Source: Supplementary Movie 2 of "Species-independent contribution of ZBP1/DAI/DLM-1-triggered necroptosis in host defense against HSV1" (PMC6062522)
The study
The authors infect cultured mouse and human cells with HSV1, either wild type or with the viral protein ICP6 missing or mutated in its RHIM (a motif that binds host RIP kinases), and follow cell viability and membrane permeability over time, to learn which viral and host factors matter.

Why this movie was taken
It is one of two time-lapse movies cited together for infection with wild-type or ICP6 mutant virus. The cells are most likely wild-type primary mouse embryonic fibroblasts. The caption does not name the virus; from the order in the text this is probably the ICP6 RHIM mutant (F mut RHIM), but that is not certain. Single fluorescence field: Hoechst 33342 (blue) stains the nuclei of all cells; Sytox Green (green, cyan where it overlaps blue) stains nucleic acid only in cells whose membrane has become permeable. Dyes were added after a 1 h infection. 26 frames; interval not stated and no clock printed. Scale bar 200 µm.

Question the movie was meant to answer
Does membrane permeability change in the infected cells over time, and if so when and in how many cells?

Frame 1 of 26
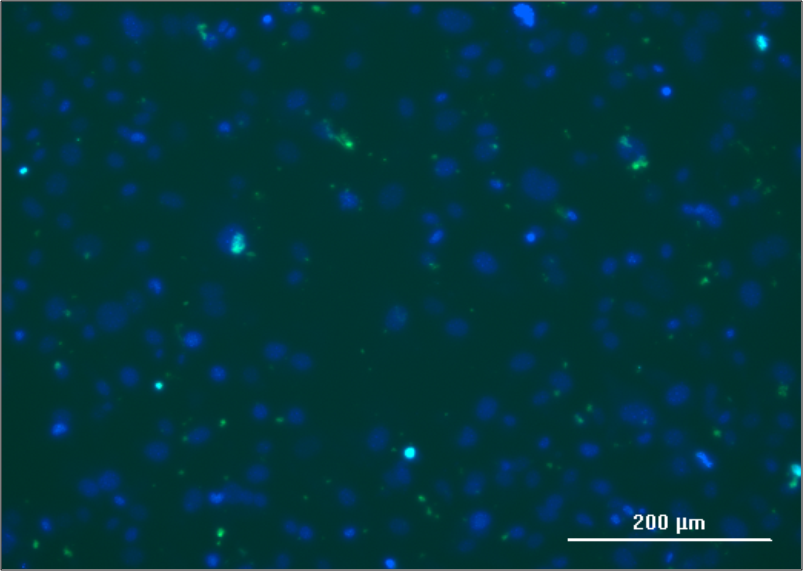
A sheet of what are most likely mouse embryonic fibroblasts has just been exposed to HSV1, and at this point nearly all the cells still hold their plasma membranes closed. Hoechst enters living and dead cells and marks every nucleus, whereas Sytox Green reaches DNA only once the membrane leaks. Most nuclei here are oval, softly stained and free of Sytox. Only a handful are Sytox-positive, several of them small and condensed, so these cells had probably died before or during handling, too early to blame confidently on the virus. The scattered Sytox specks lying beside or between nuclei are probably debris or nucleic acid from dead cells rather than newly permeable nuclei. One dense Hoechst bar could be a metaphase plate, though a shrunken nucleus would look similar.

In other work on mouse cells, ICP6 uses its RHIM to engage RIPK1 and RIPK3; RIPK3 then phosphorylates MLKL, which breaches the plasma membrane in necroptosis. If this virus is the RHIM mutant, as seems probable, that route should lack its ICP6 trigger. The movie therefore tests whether intact nuclei later take up Sytox, or whether the barrier holds. Sytox entry alone would not distinguish necroptosis from other lytic or late apoptotic death.

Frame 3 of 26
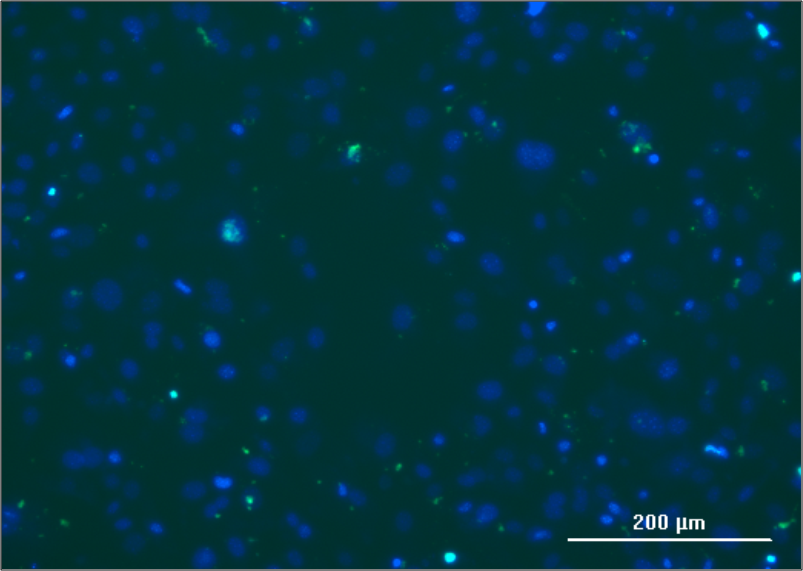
Nearly all the cells still keep their plasma membranes closed, so infection has not yet caused widespread leakage. Most nuclei remain free of Sytox, and the leaky ones are largely those that began that way. One compact Sytox-positive nucleus is displaced by about 100 µm and then stays put, which suggests a loosely attached dead cell. A dense, rod-shaped nucleus gains brightness and perhaps some Sytox, so early leakage in a dying cell now seems likelier than mitosis if this is the bar noted earlier. Two Sytox-bright nuclei appear at the field's margins, but they could have drifted in.

The Sytox-negative nuclei change position relative to one another, as expected of living, crawling fibroblasts. Their brighter internal dots resemble the chromocenters of mouse nuclei. Some Sytox clumps stay beside particular nuclei and rearrange around them, so neighbours may be carrying or engulfing dead-cell remains. A few compact, Hoechst-bright nuclei still exclude Sytox, showing that chromatin condensation need not coincide with membrane rupture.

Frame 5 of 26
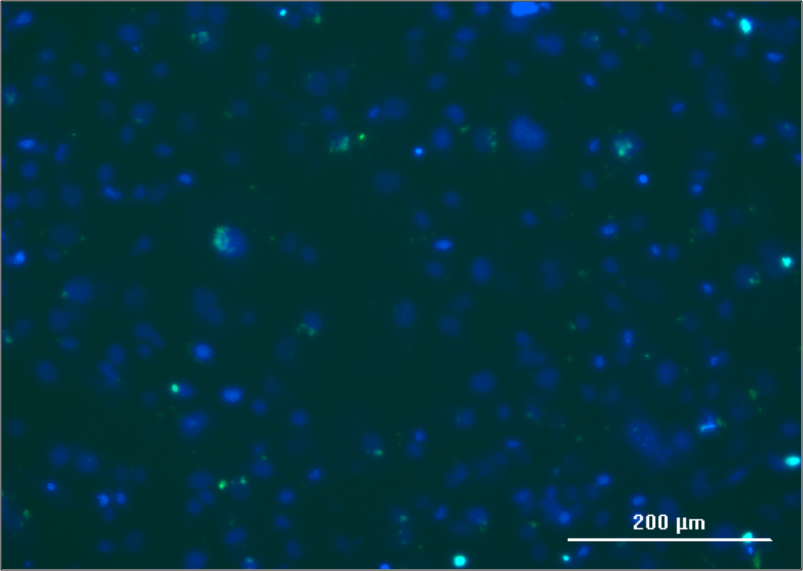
Most cells still keep their plasma membranes closed, with no wave of permeabilisation. Dye uptake remains sporadic: one compact, Hoechst-bright nucleus that first excluded Sytox appears to become positive one frame later. If it is the same nucleus, condensation preceded leakage, which fits late apoptosis with secondary membrane failure, though other dying cells can also look this way. Another small positive nucleus appears at the edge but may have drifted in, while an earlier one disappears, probably by detaching. The count of leaky cells is therefore barely changed.

The large nucleus that seemed Sytox-positive now has its patchy signal gathered at one flank, leaving the rest negative. The dye probably marks nucleic acid remnants on or inside a living neighbour, rather than that cell's own DNA. Likewise, the partly stained rod does not brighten further and lies against an intact-looking nucleus, so it may also be a remnant, making progressive leakage there less certain.

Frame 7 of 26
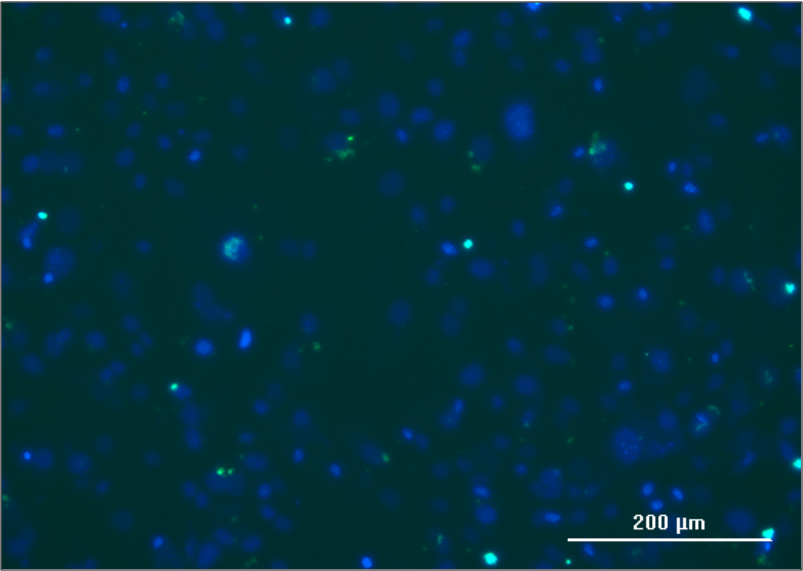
A few already dying cells now lose their membrane barrier, while the rest of the sheet still excludes Sytox. The clearest is a compact, Hoechst-bright nucleus that was Sytox-negative, begins to take up dye after one frame and is strongly positive by the next. A second condensed nucleus, already showing a trace of dye, probably becomes fully positive while shifting about 80 µm, as a rounded, weakly attached cell might. A third positive nucleus appears near the field's edge within some 40 µm of where a corpse was lost earlier, so it is probably that loose corpse returning rather than a new death. Condensation before leakage again fits apoptosis ending in secondary membrane failure, without proving it or tying it to the virus. With about a dozen positive nuclei among more than two hundred, this is a trickle rather than a wave.

Another Hoechst-bright, compact nucleus still excludes Sytox. The partly stained rod has loosened into thin, dimmer strands beside a nucleus, which further favours a remnant over progressive leakage. The large nucleus's patch only rearranges, its surroundings remaining unstained.

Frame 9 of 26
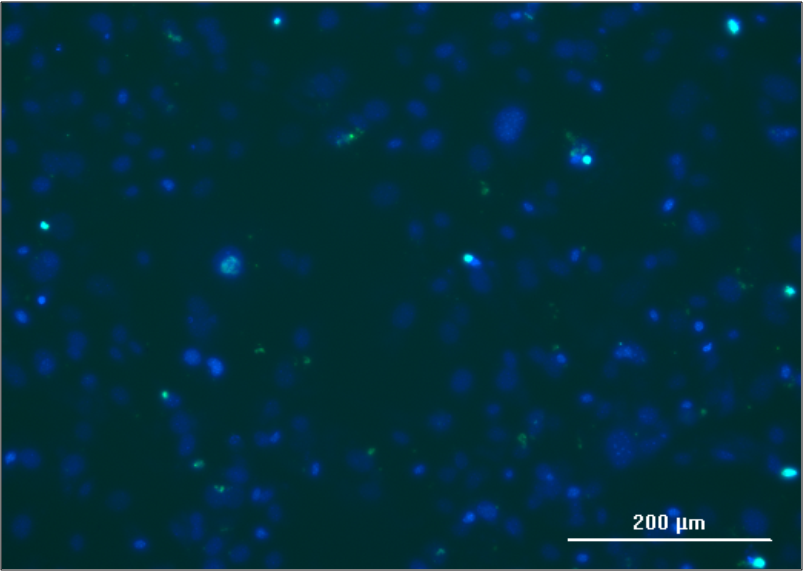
The trickle of permeabilisation pauses: I find no convincing new Sytox-positive nucleus, and nearly all the cells keep their membranes closed. One strongly positive nucleus disappears from the field's lower margin, but the whole view drifts that way, so it probably just left the field.

Living cells instead come up against corpses. One compact Sytox-positive nucleus moves about 35 µm within one frame onto a fibroblast already carrying Sytox-stained fragments, then stays there. Another is met by a Sytox-negative nucleus that moves up against it. Fibroblasts can engulf dead neighbours in other work (PMC5712531), so this may be capture or uptake, though adhesion or overlap would look the same. A pair of remnants also separates by about 30 µm, perhaps pulled apart by crawling cells.

A Hoechst-bright, elongated nucleus moves tens of micrometres yet still excludes Sytox. Another becomes patchy and irregular without Sytox; early chromatin collapse or overlapping nuclei could explain it.

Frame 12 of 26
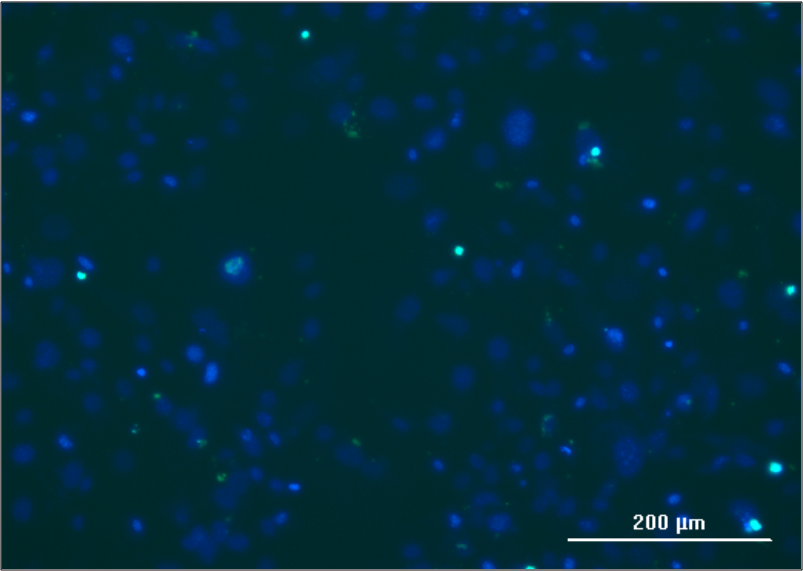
Membrane leakage stays stalled: no nucleus followed here clearly turns Sytox-positive, and nearly all the cells still exclude the dye. One positive spot appears at the lower margin, its origin unseen. Elsewhere a positive corpse travels about 40 µm and leaves past the opposite margin while nearby nuclei barely move, so the count is essentially unchanged.

Another corpse shifts roughly 80 µm to a compact, Sytox-negative nucleus, and the two then move together, as if attached. The corpse on the fragment-bearing fibroblast also stays put, which suits lasting adhesion or engulfment. By contrast, the Sytox-negative nucleus that met a central corpse parts from it within a frame, so that contact was not uptake.

The patchy nucleus I suspected of chromatin collapse separates into two nuclei that later overlap again, so overlap explains it. Some cells may still be dying: one compact, Hoechst-bright nucleus excludes Sytox throughout, and a dense crescent-shaped nucleus appears in the latest frame, possibly apoptotic condensation behind an intact membrane.

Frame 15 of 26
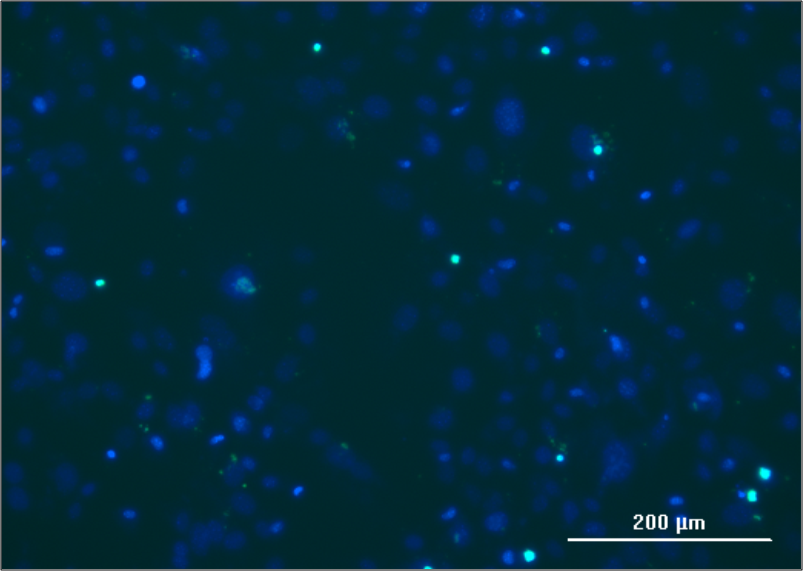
One dying cell completes the sequence from chromatin collapse to membrane failure, while the rest of the sheet keeps its barrier. The dense crescent nucleus noted last time probably rounds into a compact, Hoechst-bright, still Sytox-negative body in the next frame; that body then takes up dye and is clearly positive by frame 15. This again suits apoptosis with secondary membrane failure, though it does not identify the pathway or the virus as the cause. Another positive nucleus appears abruptly in the sheet with no visible precursor, so a loose corpse may have drifted in. A third leaves past the side margin, so there is still no wave.

A uniformly Hoechst-bright, round nucleus appears within one frame and continues to exclude Sytox. It could belong to a condensing, mitotic or newly settled cell.

One corpse parts from its compact neighbour; if this is the pair I thought attached, that contact was only transient. The corpse on the fragment-bearing fibroblast remains in place, still compatible with adhesion or engulfment.

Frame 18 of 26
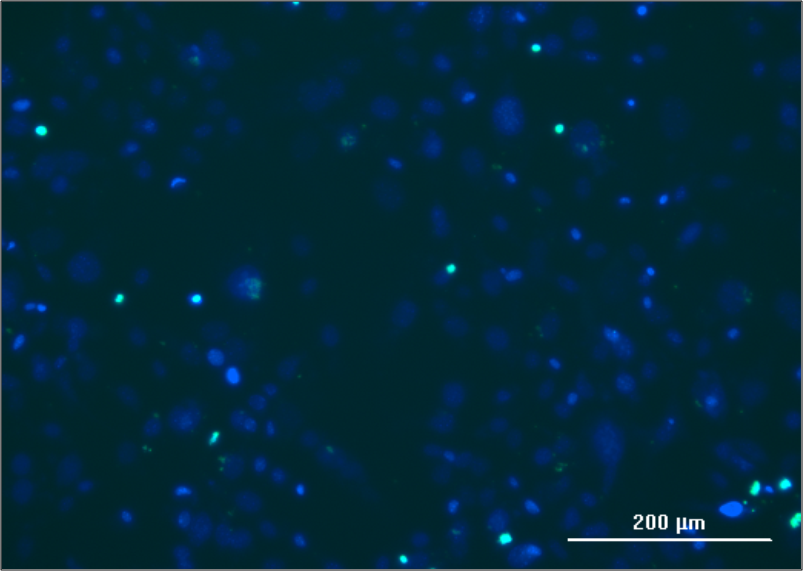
A few more dying cells lose their membrane barrier, but leakage is still a trickle among roughly two hundred nuclei. Below the sparse area, a condensed, elongated nucleus that excluded Sytox shows a first trace of dye and is clearly positive one frame later, almost without moving. A Hoechst-bright nucleus at the side margin probably follows. The round, bright nucleus noted last time holds out, then moves and is lost; two compact positive nuclei appear nearby in the latest frame, and one may be that cell after rupture.

Other cells change their nuclei while keeping the barrier. A kidney-shaped nucleus narrows into a dense crescent, so chromatin collapse again precedes leakage, as in apoptosis. Beside loose corpses near the lower right, where only a pale nucleus lay one frame earlier, a large nucleus is now smooth and uniformly Hoechst-bright without Sytox; either that cell changed within one frame or a loose dying cell arrived. Whether the virus drives these changes remains unresolved.

The corpse on the fragment-bearing fibroblast now separates from it by tens of micrometres while the Sytox-stained fragments stay behind, so my suggestion that this corpse was engulfed was probably wrong.

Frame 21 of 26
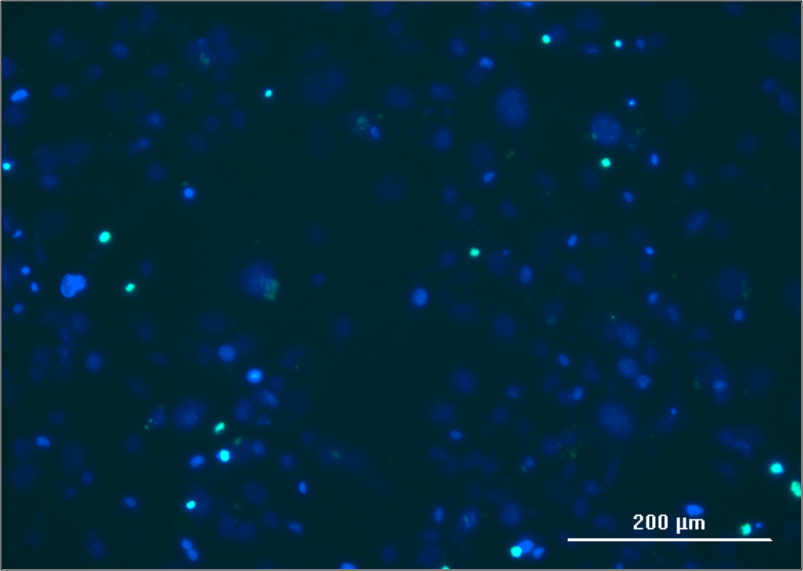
A small number of cells keep dying one at a time, while the sheet as a whole holds its membrane barrier: Sytox-positive nuclei rise only from about 13 to 17 among roughly two hundred. The clearest loss is a compact, Hoechst-bright nucleus at the upper margin, which excludes Sytox for three frames and is positive by frame 21. Near the lower left, an oval nucleus probably collapses into a small, partly stained body within one frame and is fully positive in the next. A third cell leaks more slowly: a large, smooth, Hoechst-bright nucleus left of the sparse area begins to shrink and takes up a little dye at its centre. Other positive nuclei have no clear precursor, and corpses shifting over 100 µm make drift plausible.

The crescent nucleus noted last time rounds into a compact body within one frame but still excludes dye two frames later, so collapsed chromatin can persist behind a closed membrane. Farther left, a large, pale nucleus brightens steadily and becomes compact and lobed without Sytox. This could be apoptotic chromatin condensation or an enlarged, perhaps polyploid cell entering mitosis; its later dye uptake or division would distinguish them. There is still no synchronous lytic wave, as expected if the virus lacks a working RHIM, though other explanations remain.

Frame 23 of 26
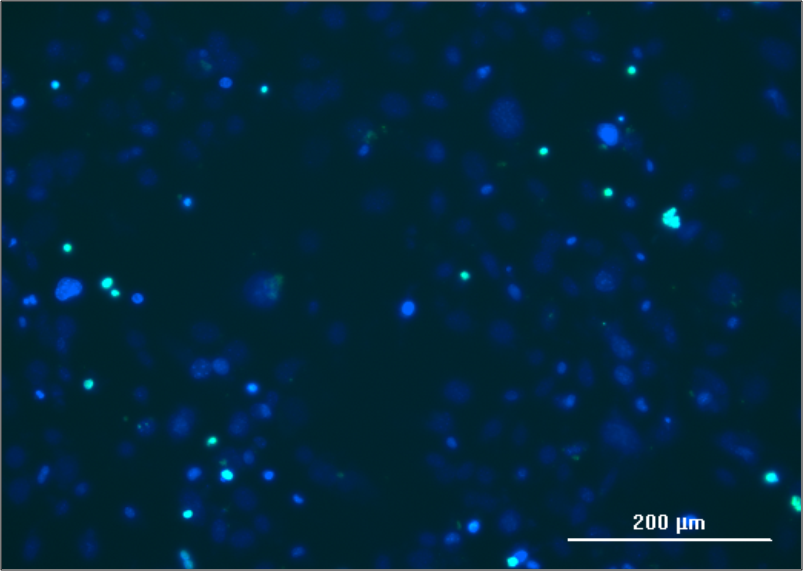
Individual cells continue to pass from nuclear condensation to membrane failure, at very different speeds. Left of the sparse area, a pale nucleus probably becomes round and Hoechst-bright within one frame, then compact and Sytox-positive in the next, almost in place. By contrast, the former crescent nucleus, compact since frame 19, only now begins to take up dye, so its collapsed chromatin sat behind a closed membrane for about four frames. At the lower margin, an elongated, two-part nucleus that excluded Sytox also fills progressively, and a Hoechst-bright nucleus nearby becomes partly stained. The centrally stained nucleus left of the sparse area keeps shrinking without filling. A large, lobed Sytox-positive mass appears, then shifts over 100 µm, so it is probably a loose corpse or clump rather than a rupture here.

Other cells condense without leaking. A large pale nucleus near the upper right becomes smooth, bright and more compact within one frame, and a central nucleus stays bright and round. The large lobed nucleus neither divides nor admits Sytox, so apoptosis and mitotic entry both remain possible. About 22 nuclei are now Sytox-positive, including partly stained ones, against 17 before, some by drift, so leakage remains asynchronous and confined to a small minority.

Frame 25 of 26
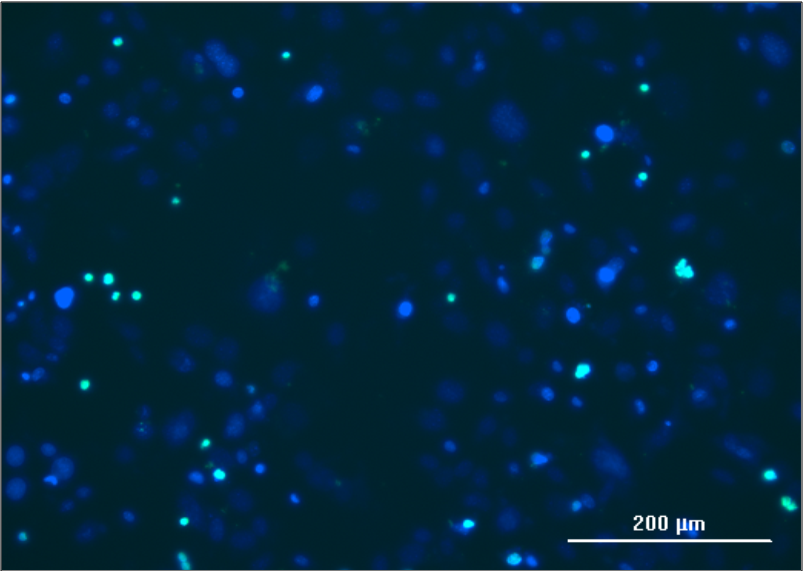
Cells are now changing faster: Hoechst-bright nuclei that still exclude Sytox double from about 10 to 20 within one frame, and Sytox-positive nuclei rise from about 22 to 27, including faint ones and possible drifters. In the dense area right of centre, pale nuclei become compact and Hoechst-bright together, then one in that group is strongly Sytox-positive a frame later; movement makes its exact precursor uncertain. Just above, two adjoining nuclei brighten, then take up dye partially and almost in place without first becoming compact. A compact cell beside the sparse area and another near the lower margin probably also rupture. The former crescent nucleus finishes filling with dye, completing one continuous record from chromatin collapse to leakage.

Elsewhere, a pale nucleus gains a bright rim before becoming smooth and dense, suggesting chromatin margination; apoptosis could do this, and HSV1 displaces host chromatin outward in other work (PMC5378911). The large lobed nucleus also shrinks and smooths without dividing, making mitosis less likely. Brightening still usually precedes leakage, but a cell heading for lysis could show that order too, so it does not identify apoptosis. Most nuclei exclude Sytox, yet dying is no longer just a steady trickle.

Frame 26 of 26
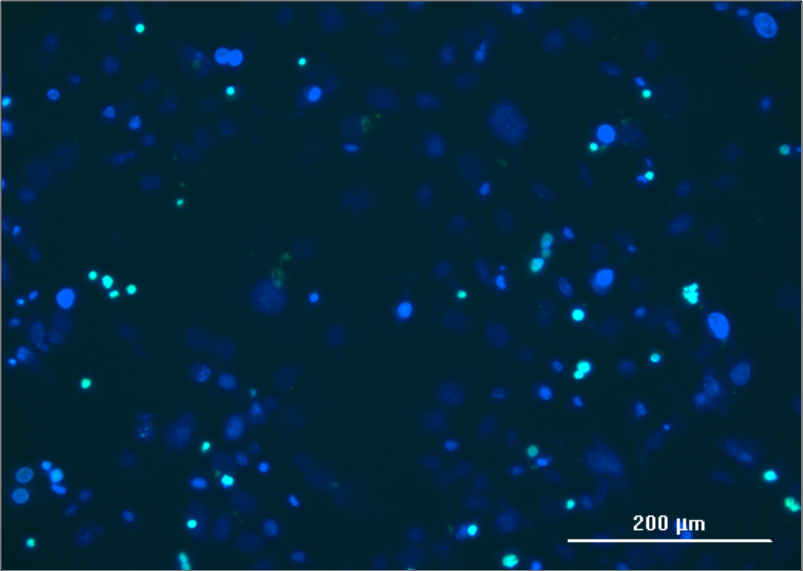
The cells end the movie dying at their fastest rate so far, with Sytox-positive nuclei rising from about 27 to 38 in one frame, including faint ones. Three compact, Hoechst-bright nuclei lose their barrier almost in place: two in the dense area right of centre and one near the upper margin. At the lower left margin several neighbouring nuclei brighten and stain together; two of them are oval, only modestly smaller and bright-rimmed, and they are already partly stained, so leakage can begin before a nucleus collapses. A weakly stained nucleus near the lower margin also brightens, as more dye reaches its DNA.

More cells enter the condensed stage. A large pale nucleus on the right probably moves about 40 µm and becomes dense, while one at the upper right corner becomes bright with a sharp edge, suggesting chromatin margination. At the upper left, two touching pale nuclei, already separate objects before, condense together into two smooth round bodies, so this is not a division; neighbouring or binucleate cells dying in step would look like this. The lobed nucleus still excludes dye.

Permeabilisation therefore comes late and asynchronously, reaching roughly 15% of nuclei. That would suit a RHIM-defective virus, but proves neither the virus nor the pathway, and dying was still accelerating when recording stopped.

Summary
Cultured cells, probably mouse fibroblasts, keep Sytox Green off their DNA while the plasma membrane is closed; Hoechst marks every nucleus. In frame 1 almost all of more than two hundred nuclei exclude Sytox, and the few positive ones were probably dead already. Through frame 15, leakage is sporadic, with a pause around frames 9–12, and living cells keep crawling among drifting corpses. Single cells then fail one by one, giving about 17 positive nuclei at frame 21. From frame 23 the sheet changes faster: Hoechst-bright, still closed nuclei double within one frame, and positives rise from about 22 to 27 at frame 25 and 38 at frame 26, many in the dense area right of centre.

Where a cell could be followed, its nucleus usually became brighter and often compact before dye entered, though a few late nuclei stain while still large. The paper's companion movie, probably wild-type virus, shows the same order during mass permeabilisation, so the order does not by itself indicate apoptosis. In other work, wild-type ICP6 triggers RIPK3-dependent necroptosis in mouse cells through its RHIM (PMC4859980). A missing early lytic wave would suit a RHIM mutant, although RHIM-deficient virus is also reported to engage ZBP1 (PMC9521923).

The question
Yes, permeability changes, but late and in a minority of cells. Frames 1–15 show little net gain, frames 18–21 a slow trickle and frames 23–26 a clear acceleration to roughly 15% of nuclei. Frames 7, 15, 17 and 26, and one cell followed from crescent at frame 18 to leakage at frames 23–24, contain the clearest conversions.

The companion movie sharpens this: there Sytox-positive nuclei exceed a quarter by frame 11, reach about half by frame 16 and nearly 80% by frame 25, against about 11% here at frame 25. If the frame intervals match, death here is strongly delayed. That fits loss of the ICP6 RHIM, but neither movie is labelled with its virus, and no interval or clock gives hours. Without an uninfected field, the remaining death cannot be assigned to the virus. Drifting corpses make counts approximate, and death was still rising at the end.

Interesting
First, nuclei exclude Sytox for one to about five frames after becoming bright and compact. Both apoptosis with secondary lysis and a slower necrotic course could give this; I am fairly sure of the order, not of the mechanism. Live caspase-3 reporters, zVAD and RIPK3- or MLKL-deficient cells would test it.

Second, several large nuclei become smooth and Hoechst-bright, sometimes rimmed, and stay closed for several frames, whereas similar-looking nuclei in the companion movie can leak within one or two. Viral replication compartments may be pushing chromatin outward (PMC5378911), or a dying cell may be stalled before rupture; confidence is low. ICP8, phospho-MLKL and cleaved caspase-3 staining in tracked cells would distinguish them.

Third, Sytox-stained fragments stay beside some living nuclei, notably one large nucleus left of centre, where the patch finally lies off the nucleus's flank. Fragment signal across the field falls about tenfold, mostly by frame 9, and falls in the companion movie too, while compact dead nuclei keep their brightness, so bleaching alone is unlikely. Cells may be engulfing and digesting remains, though detachment or DNA breakdown could explain it; confidence is low to moderate. Membrane and lysosome markers and phagocytosis inhibitors would test it.

